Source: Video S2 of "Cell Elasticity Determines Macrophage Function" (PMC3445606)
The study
The authors culture macrophages on polyacrylamide gels of different rigidity, or treat them with biological activators, cytoskeletal inhibitors or stretch. They measure the mechanical properties of the cells and test functions such as uptake of particles and response to bacterial LPS.

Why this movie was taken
It shows live murine macrophages (probably the RAW 264.7 line used for the paper's mouse work; the caption does not name it) on a more rigid substrate, 76.8 kPa. It is a companion to a movie of cells on a less rigid gel (1.2 kPa). The caption mentions no drug, activator or added beads. Single greyscale panel, apparently transmitted light with no fluorescent marker; the exact imaging mode is not stated for this movie. The black arrows were added by the authors to mark places of interest. Scale bar 10 µm. No clock is printed, and the frame interval and total duration are not given. Many frames are repeats (about 87 distinct of 326).

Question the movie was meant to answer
What do the surface and outline of macrophages do over time on a rigid substrate, and how does this compare with cells on a softer one?

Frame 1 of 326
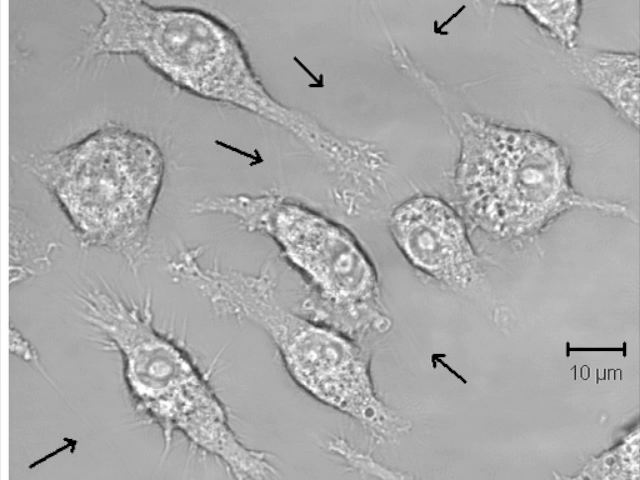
These macrophages have attached and spread on the stiff gel, where their shape reflects a balance between actin polymerisation pushing the membrane outward, myosin II pulling the cortex inward, and adhesions holding the ends in place. In other adherent cells, integrin adhesions on a rigid substrate bear more load, which favours actin assembly and spreading; the experiment asks whether macrophages, which use the same machinery to probe, crawl and engulf, also adjust their surface activity to stiffness.

Most cells here are elongated or polarised, with a thick body around the nucleus drawn out into thin processes, some tens of micrometres long, that end in frayed, ruffled tips. Fine, straight spikes, probably filopodia or retraction fibres, fringe several cells, most densely the spindle-shaped cell nearest the lower arrow; a still cannot show which are growing and which were left by a withdrawing edge. Unlabelled contrast from refractive index reveals nuclei with prominent nucleoli and a granular cytoplasm. One rounder cell is packed with vesicles or vacuoles, probably endosomes, lysosomes or lipid droplets. Two central cells touch, and small rounded protrusions, either blebs or ruffles, sit near their contact. The cells look intact and well attached, but motion must come from later frames.

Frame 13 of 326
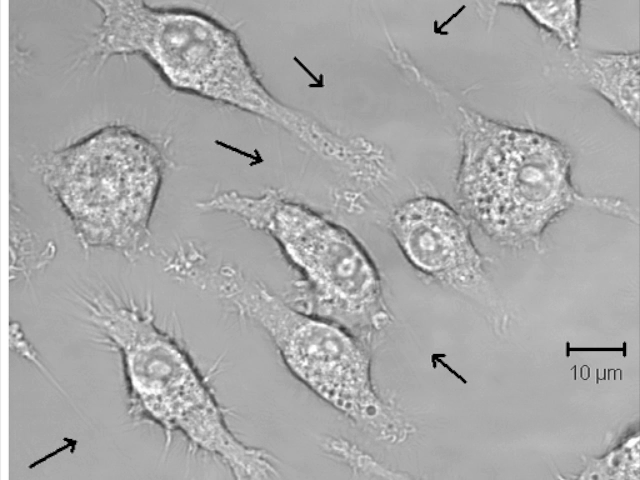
Surface remodelling is concentrated in the cells' thin processes, while their bodies and nuclei stay nearly in place. The lower central macrophage reworks the process pointing toward the rounded cell on its left. The spiky veil along its upper side collapses into a compact, bright fold that shifts little and then fades, leaving the middle of the process narrower. Small curled and ring-like ruffles then appear farther out, while the frayed tip stays roughly where it was.

This fits an actin-supported edge losing its hold, folding upward and being taken back into the cortex, while adhesion near the tip probably resists the pull of myosin II. The rings could be ruffles closing into macropinocytic cups, but no vesicle can be seen forming.

Many spikes on the spindle-shaped cell persist, so that fringe is fairly stable over this interval. The knobs near the central contact change shape but remain, still not clearly blebs or ruffles.

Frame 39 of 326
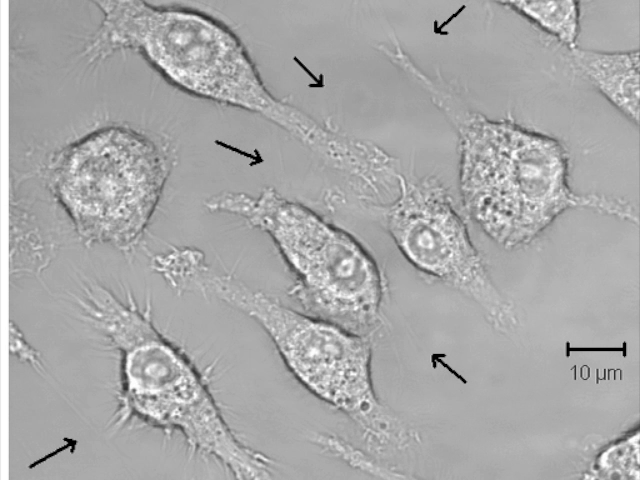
Ruffling moves from the shaft to the tip of the lower central macrophage's process, so actin-driven membrane folding probably shuts down in one patch while it builds in another. A curled fold on the shaft brightens, shrinks and disappears. A second fold then rises beside the tip and merges into a compact cluster of ruffles, leaving a narrower, smoother shaft with a few fine spikes. Local switching of Rac and Arp2/3 activity could do this. Some folds may close into macropinosomes, but no vesicle can be followed inward.

The small oval cell, smooth at first, ruffles and broadens at its upper end. The upper elongated cell's process reaches it, ending in a curved band that appears to touch or overlap it; signalling between them cannot be judged.

The knobs near the central contact largely disappear, so they were transient, though still not clearly blebs or ruffles. Cell bodies again barely travel: surface turnover continues without much migration.

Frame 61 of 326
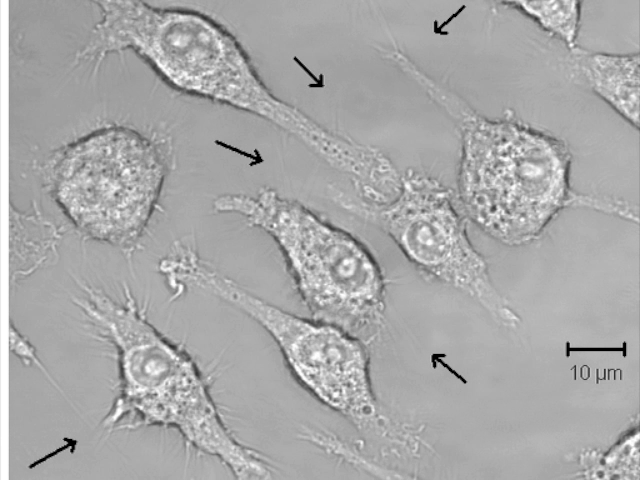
The lower central macrophage converts the ruffle cluster at its process tip into a single large fold. The honeycomb of small folds first draws out a point on the side facing the spindle-shaped cell; this lengthens into a bright, bent flap several micrometres long, then shortens and curls into a hook. Actin polymerisation probably pushed out the flap, with the curl reflecting loss of support or pulling by the cortex. The rest of the cluster shrinks and the tip draws back slightly, so adhesion there may be weakening. The hook has not closed into a visible macropinosome.

The upper elongated cell's process also narrows, its broad veil giving way to a smoother shaft with a looped end still at the small oval cell. That cell's opposite tail tapers to a compact tip.

The spindle-shaped cell's spikes nearest the lower arrow thicken into a web-like fold, so its fringe is less static than it first seemed. Cell bodies still shift very little.

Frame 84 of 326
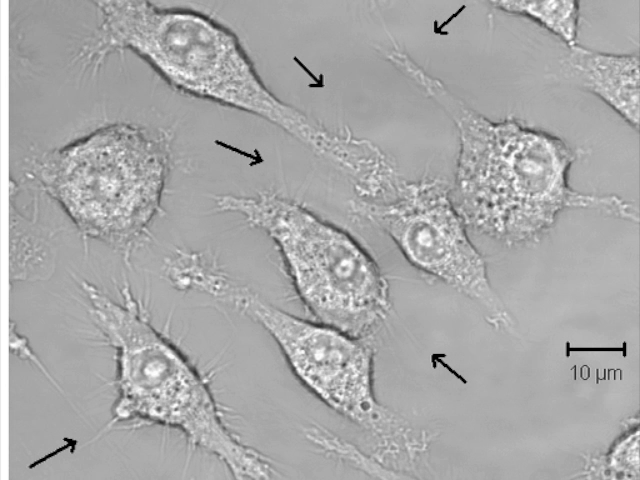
The lower central macrophage takes its hooked fold back and probably internalises a macropinosome at its base. The hook shortens early; a dark pocket beside it rounds up into a distinct vesicle about 1 µm wide, which then leaves the shrinking folds and moves roughly 2.5 µm toward the body, with two smaller ones ahead of it. The hook itself contracts to a bright knob. Sealing cannot be resolved in transmitted light, but a separate, moving vesicle is hard to explain as a gap between folds; in macrophages, ruffles often yield macropinosomes near their base (PMC8355319). An older vesicle already in the shaft also creeps inward by nearly 2 µm, and the outer shaft roughens again into small folds and spikes.

The spindle-shaped cell's web-like fold collapses into a rounded knob against the body. A thin strand still runs outward from it, probably a retraction fibre held by adhesion while myosin II or membrane tension pulled the edge in.

The upper elongated cell's looped end breaks up into a ruffled cluster and withdraws a few micrometres, loosening its apparent contact with the small oval cell, while new spiky folds rise along its shaft. Cell bodies still barely travel.

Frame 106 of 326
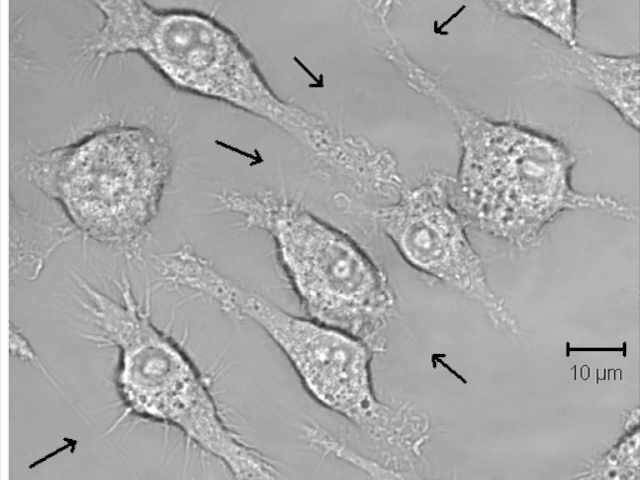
The lower central macrophage re-extends the process it had been gathering in while carrying vesicles the other way. The compact knob at its tip loosens and spreads into a longer, flatter, frayed end that advances roughly 2–3 µm toward the rounded cell, so actin assembly has probably regained the upper hand over cortical pull. The vesicle that arose beside the hook meanwhile moves about 4 µm toward the body and the older one ahead of it about 2.5 µm. Opposite movement of tip and vesicles favours active inward transport over passive drag, although rearward cytoplasmic flow remains possible. A fine, curved spike also reaches out from the shaft toward the spindle-shaped cell, then is gone, leaving a small ruffle nearby; it was probably a short-lived filopodium. At the cell's opposite end, a bright fold rises at the far margin as the veil there widens.

The spindle-shaped cell absorbs its rounded knob into the body, smoothing that edge, while a straight spike remains, consistent with a retraction fibre still anchored to the gel.

The upper elongated cell raises a long fold along its process, which gives way to scalloped ruffles close to the small oval cell. A ring-like fold appears beside them, possibly an open cup, though uptake is not visible. Cell bodies remain nearly stationary.

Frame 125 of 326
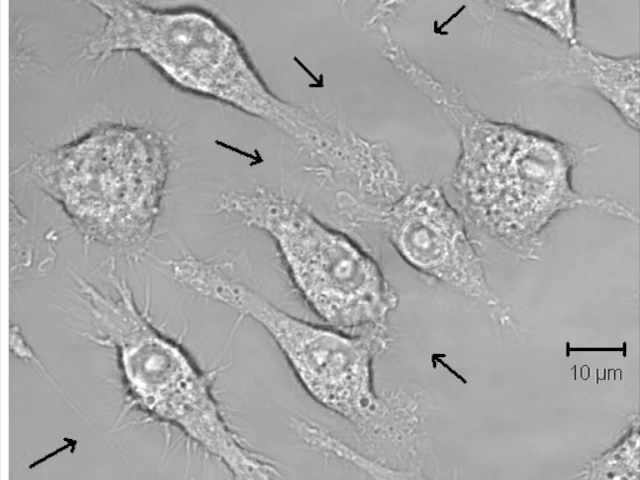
The lower central macrophage briefly ruffles the base of its process, then sends a thin strand from this area toward the spindle-shaped cell. A bright fold rises along the shaft and quickly shrinks. The strand appears next, initially bent, then straightens and seems to reach that cell's spiky flank, suggesting a tethered filopodium or retraction fibre under tension. Which cell made it, and whether the membranes touch, is unclear.

The vesicle that came from the hooked fold stops its inward run and parks in the shaft beside smaller ones, so transport here is intermittent. The innermost vesicle is lost from view where the process meets the body, perhaps because it enters thicker cytoplasm. The process tip undoes its recent advance, narrowing by roughly 2–3 µm and leaving fine strands toward the rounded cell. A faint veil spreads from its upper side, so protrusion and withdrawal coexist within one process.

The spindle-shaped cell loses its straight, bright spike, so that anchorage was temporary. The ring near the small oval cell widens into a loop that appears continuous with its process, making a closing cup less likely.

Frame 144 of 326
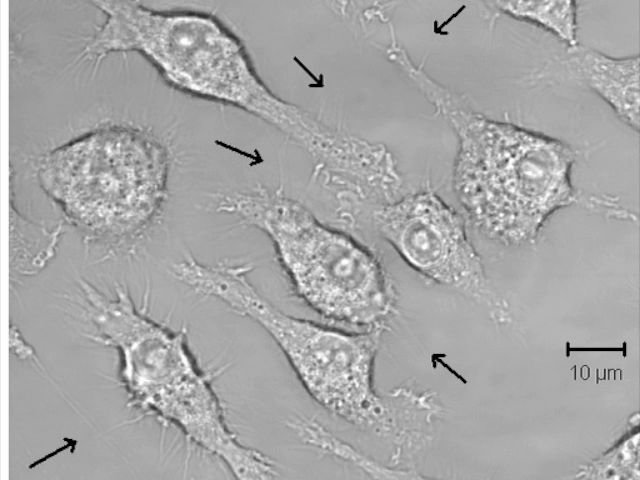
A cell at the left edge curls a ruffle into cups while the lower central macrophage folds and withdraws a veil. The left-edge cell's open loop rounds up early into a bright-walled fold holding two dark-centred pockets, which persist; this is how macropinocytic cups look from above, although sealing cannot be seen yet.

The lower central cell's veil breaks into small folds, then gathers into one bright flap that thins to a streak, consistent with actin-driven protrusion followed by loss of support. The strand toward the spindle-shaped cell shortens into this macrophage's shaft, leaves a small bright knob and disappears, so it probably belonged to this cell and let go at its far end. Two small vesicles in the shaft run about 4 µm closer to the body while the larger one beside them stays parked; such selective movement suggests transport along microtubules rather than flow of the whole cytoplasm. At the cell's opposite end, the thin veil raises new bright ruffles.

The loop near the small oval cell breaks into separate curved folds, further weakening the cup reading there. The vesicle-rich macrophage draws its lower margin inward and thins its upper process to a beaded strand, probably as cortical tension pulls between remaining adhesions.

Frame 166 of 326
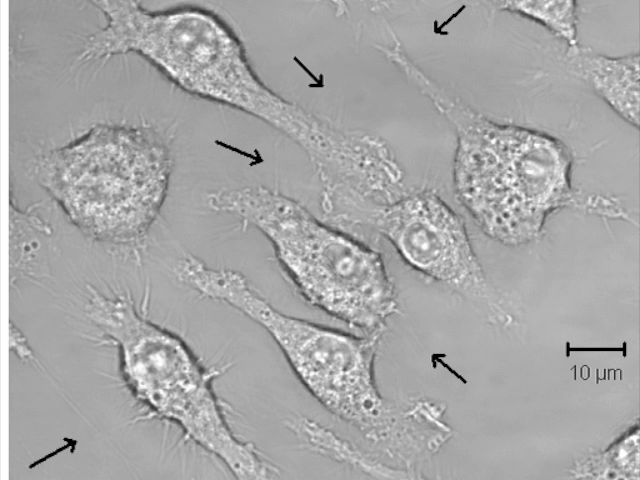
The left-edge cell gives the movie's clearest macropinocytosis so far. Its pocketed fold breaks down, but the pockets do not go with it: they remain as three round, dark vesicles, then as two, each about 1 µm wide and side by side behind a low, smooth margin. Their continuity from cup to free vesicle argues that at least some sealed; closure itself is below what this contrast can show. In other macrophages one ruffle often yields several macropinosomes (PMC8355319).

The lower central macrophage finishes resorbing the bright flap on its process while building a larger ruffle at its opposite end, so protrusive actin activity now dominates there. The veil's folds gather into a compact cluster, then open into a broad, bright fold whose edge advances about 1–2 µm. In the process shaft, the inner dark vesicles move a little under 2 µm toward the body while the outer one stays put, which supports independent inward transport, probably along microtubules.

The neighbouring central macrophage advances and broadens its frayed tip, while the spindle-shaped cell loses one flank spike and grows another. In the vesicle-rich cell, the bright bead on the upper process spreads out and a side strand is lost, while the main strand stays, consistent with one tether releasing.

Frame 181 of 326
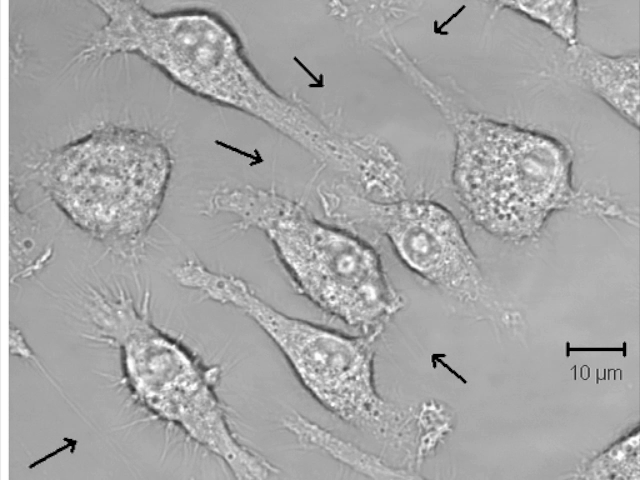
The left-edge cell's two new vesicles appear to fuse. They sit side by side at a steady size for most of the interval, then in one step are replaced by a single rounder vesicle, about 1.3–1.4 µm wide against 1 µm each, in roughly the same place. That size is close to what pooling their contents or membranes would give, and fusion of neighbouring macropinosomes is known in macrophages (PMC8355319); one vesicle sliding over the other is less likely. A new bright fold rises along the same margin as they merge.

The lower central macrophage stops spreading the ruffle at its opposite end and gathers it into a compact, honeycombed rosette, leaving the veil behind it narrower. One ring-like pocket in the rosette keeps a dark centre throughout, possibly a cup. The upper elongated cell's tip ruffles likewise condense beside the small oval cell as its shaft narrows and smooths. In the lower central cell's long process, the inner dark vesicle creeps about 2 µm toward the body and fades, while the outer one stays put, again favouring selective inward transport.

The spindle-shaped cell's flank spike folds into a rounded knob, repeating the earlier collapse. A cell at the top edge spreads a frilled veil toward the vesicle-rich cell's process.

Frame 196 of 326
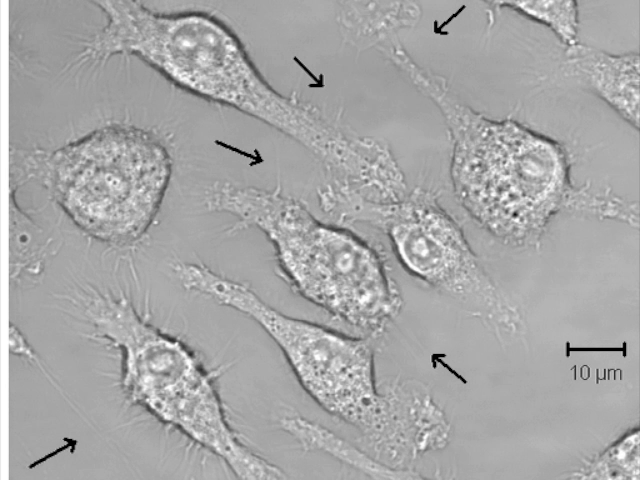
The lower central macrophage reverses the gathering at its opposite end, spreading the narrow stalk behind the rosette into a broad, thin veil late in the interval while the rosette loosens into low folds at its outer margin. The upper elongated cell's tip likewise flattens and widens over or against the small oval cell's process. Renewed Arp2/3-driven protrusion with fresh adhesion probably drives both, so the earlier condensation was a phase of an extension-retraction cycle rather than lasting withdrawal.

One dark-centred pocket in the rosette keeps its bright wall as the folds around it loosen, which makes it a likelier macropinocytic cup than a chance gap. The large dark vesicle at the base of the veil has been there since the first frame and stays put, so the rosette did not make it. The outer vesicle in the long process also stays put.

The spindle-shaped cell quickly flattens its knob, leaving straight spikes that persist, again consistent with retraction fibres or filopodia. At the left edge, the tall fold gives way to a low veil, while the merged vesicle keeps its size and moves about 1 µm away from the margin. Holding its size fits a lasting fusion product.

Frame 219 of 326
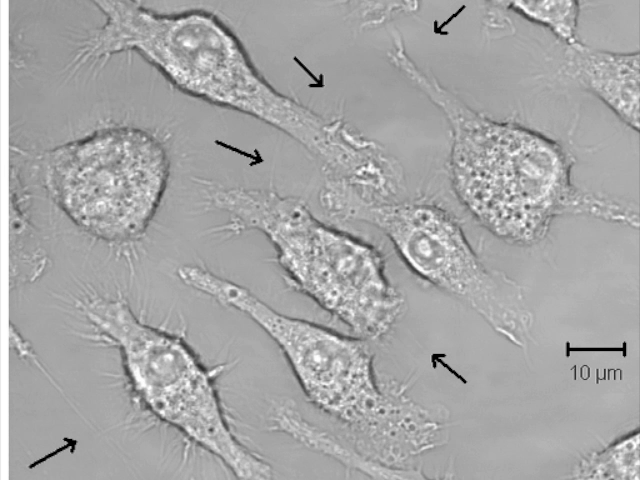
The lower central macrophage flattens its rosette into a low, broad veil and appears to keep one of its pockets as a vesicle. The bright-walled pocket followed since the rosette formed loses its surrounding folds, stands alone as a round, dark vesicle about 1 µm wide and moves about 2.5 µm toward the body. This is strong evidence for macropinocytosis here too, although the moment of sealing is not resolved. Several smaller vesicles also show in the veil; thinning may simply have exposed those.

At the opposite end, the process tip smooths and draws back about 1 µm, while the outer vesicle, stationary until now, moves about 2.5 µm toward the body late in the interval. It outpaces the tip, which favours transport over passive drag and shows that its earlier stillness was a pause.

The neighbouring central macrophage's small dark vesicles appear to give way to one larger one near the base of its process, suggesting fusion, though stacking in depth could look the same.

The upper elongated cell again folds its flattened tip into bright ruffles, as the small oval cell fans out its far tail and raises a sharp fold at the edge. The spindle-shaped cell thickens a flank spike into a fold, again without its body travelling.

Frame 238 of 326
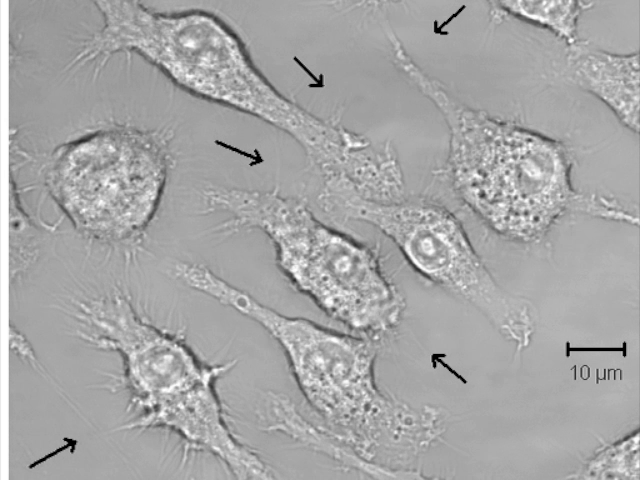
The lower central macrophage carries the outer vesicle in its long process another 2–2.5 µm toward the body, in a slow, fairly steady creep, while the process tip frays and re-extends about 1–2 µm the other way. Opposite movement within one shaft again points to motor-driven inward transport, probably by dynein on microtubules, although rearward cytoplasmic flow could contribute. The veil at the opposite end breaks into lobes and draws in its lower margin, as its rosette-derived vesicle moves about 1 µm inward. Just below this cell, a process entering from the bottom edge, which has been advancing since the start, fans out into a frayed tip.

The upper elongated cell lowers its bright tip ruffles, leaving a patch of dark, round spots, then raises a sharp fold farther back. The spots could be new macropinosomes or gaps between low folds. The small oval cell gathers its fanned tail into a compact ruffle.

The spindle-shaped cell extends its flank fold into a branched point and roughens its opposite flank, so cortical activity there becomes more widespread.

The neighbouring central macrophage's single large vesicle separates into two again, so it was probably two overlapping vesicles rather than a fusion product.

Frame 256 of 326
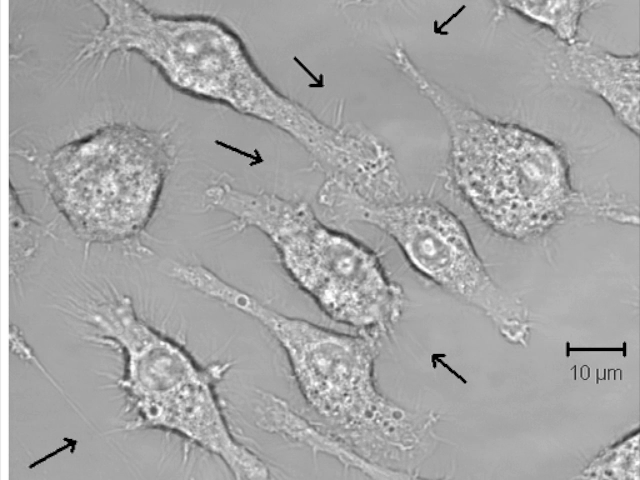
The lower central macrophage's large vesicle in the long process halts, holding its place throughout after its steady creep. Stop-and-go movement still fits motor-driven transport, but the vesicle may simply be lodged in the narrow shaft. At the opposite end, the lobed veil thins to folded streaks and draws in, while the rosette-derived vesicle, now larger and sharply outlined, shifts about 2.5 µm toward the body. Here vesicle and margin move together, so retraction could be carrying it.

Withdrawal also prevails elsewhere. The spindle-shaped cell shortens its branched flank fold into a compact, stalked ruffle, the small oval cell curls its tail ruffle into a ring, and the vesicle-rich cell's upper process draws back or thins over about 3 µm, leaving a forked tip. Cortical tension probably exceeds adhesion at these ends.

The upper elongated cell lowers its sharp fold and raises a pocketed ruffle cluster at its tip. In the spindle-shaped cell, a large vesicle already present below the nucleus stands clear as the indented edge beside it relaxes; it becomes easier to see rather than newly formed.

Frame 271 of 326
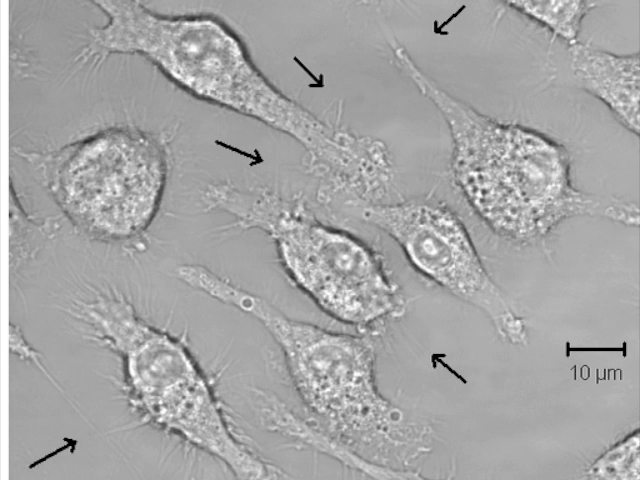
The lower central macrophage begins to flatten its body onto the gel. The dark outline that marks a steep, thick flank fades along its left side, and a thin veil spreads beyond it; neighbouring cells keep their outlines, so this is a change in the cell rather than in focus. Actin-driven spreading at the flank or a drop in cortical tension would both produce it. The process tip draws back about 1 µm and its large vesicle resumes moving inward by a similar distance, so it is not permanently lodged. The opposite veil flattens while its vesicle stays put.

The spindle-shaped cell takes back its flank ruffle after a pause: the fold keeps its pointed shape at first, then collapses to a knob and nearly vanishes, leaving a few spikes, so cortical pull or lost actin support probably won abruptly. Its large vesicle remains below the nucleus, with a weaker rim.

The neighbouring central cell spreads its looped tip into a thin, frayed veil. The upper elongated cell gathers its pocketed ruffles into an arched fold, then breaks this into scalloped folds, with a cluster of dark spots beside them. The rounded cell draws its left margin in by roughly 2 µm but leaves a thin fringe outside, consistent with cortical contraction while some adhesions hold.

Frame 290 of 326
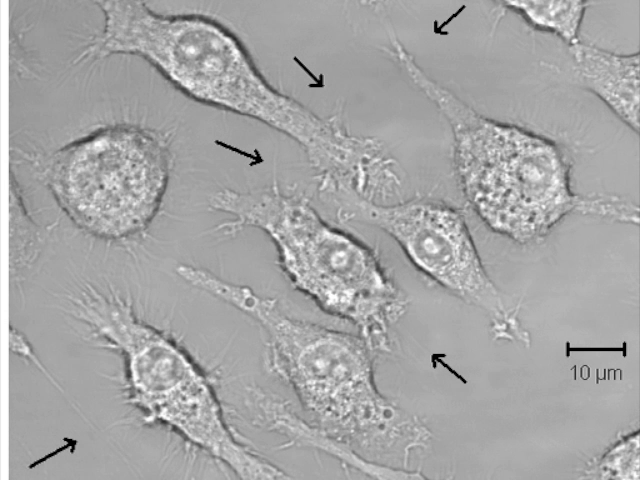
The lower central macrophage keeps flattening and spreads a thin skirt around its body. Much of the dark outline along its left flank is now gone, an upright, curved ruffle stands there on the new veil, the root of its long process broadens, and a bright knob comes and stays beside the large vesicle. Protrusion has therefore moved from the cell's two ends to its previously quiet flank. Its long-process vesicle barely moves, while the veil vesicle at the opposite end shifts about 1.5 µm towards the body as the outer margin bears a curled fold, favouring inward transport over passive drag.

The upper elongated cell turns its pocketed tip into a bright upright fold with finger-like projections beyond it. Two adjacent small dark spots there are replaced by one larger vesicle, about 1.2 µm wide, so fusion is likely and at least these spots were vesicles rather than gaps between folds.

The small oval cell opens the compact ruffle on its tail into a branched, spiky tip: a ring opens into a U-shaped fold and splits into prongs, which fits an open fold better than a sealing cup. The neighbouring central cell raises and loses a curved flap at its rear, then extends spiky ruffles beside the lower central cell.

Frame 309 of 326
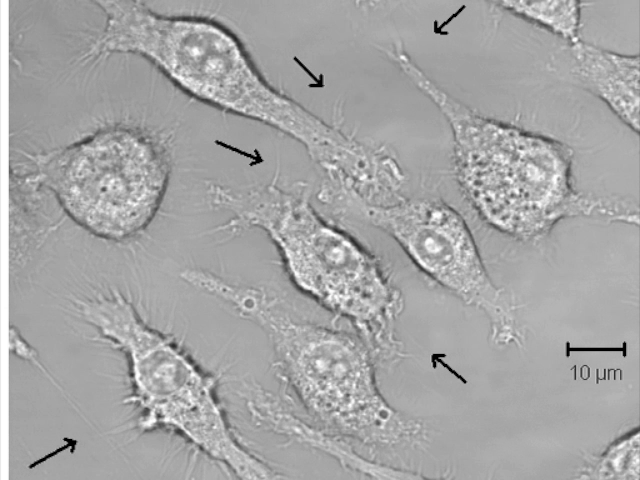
The lower central macrophage remains flattened, with a thin, textured skirt now widening the root of its long process and small ruffles still working along its left flank. It loses the curled fold on its opposite veil and draws its process tip back by nearly 1 µm, so spreading around the body coincides with slight withdrawal at both ends. Its large vesicles barely move, again fitting stop-and-go transport.

The upper elongated macrophage lowers the bright, finger-bearing fold at its tip and builds a curved one along the far margin, so protrusive actin activity shifts within one tip. The larger dark vesicle stays where it was as the folds change around it, confirming that it is an internal body, most simply a macropinosome.

The small oval cell draws its branched tail prongs into a compact, bent ruffle, so that spiky phase was brief. In the spindle-shaped cell, the ruffle on one flank enlarges into a spiky cluster and a smaller fold rises on the opposite flank, consistent with renewed actin assembly after the earlier collapse. The vesicle-rich cell's upper process narrows to a bright knob with trailing spikes, probably retraction fibres. Cell bodies still barely travel.

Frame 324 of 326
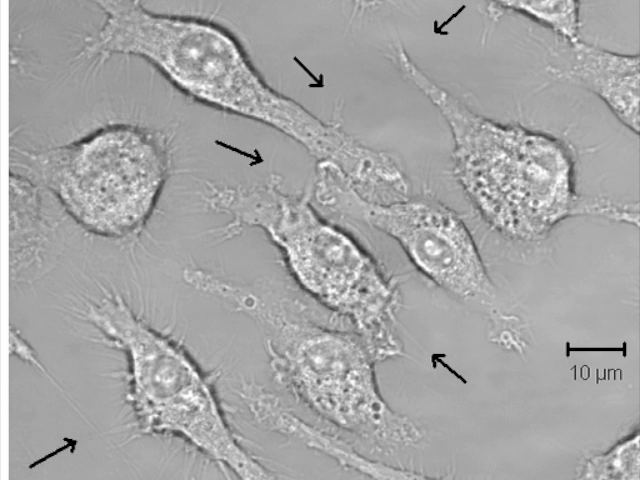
The lower central macrophage enlarges the ruffles on its flattened left flank into a frilled, curling cluster, continuing the lateral spreading that began earlier rather than starting it. Along its lower edge the dark outline partly returns as the opposite veil shrinks, so the body is regaining some thickness there. The veil's large vesicle moves nearly 2 µm toward the body with its smaller companion close by; the two have been separate throughout, so no fission is needed to explain them.

The upper elongated macrophage flattens its process tip again. The bright fold first thins, then breaks into small knobs, leaving a broad, smooth-edged veil beside the small oval cell. Its larger vesicle persists in place through this rearrangement. Close by, an arched fold rises early and stays, so actin-driven folding shifts to a neighbouring patch.

The spindle-shaped cell loses most of its spiky cluster, consistent with another pull-back into the cortex. The neighbouring central cell gathers its rear ruffles into a bright streak, then a pointed flap.

Across the movie, these cells repeatedly rebuild their surfaces, and some take in vesicles as they do so, with little body migration; whether stiffness sets this pace requires a matched softer-gel comparison.

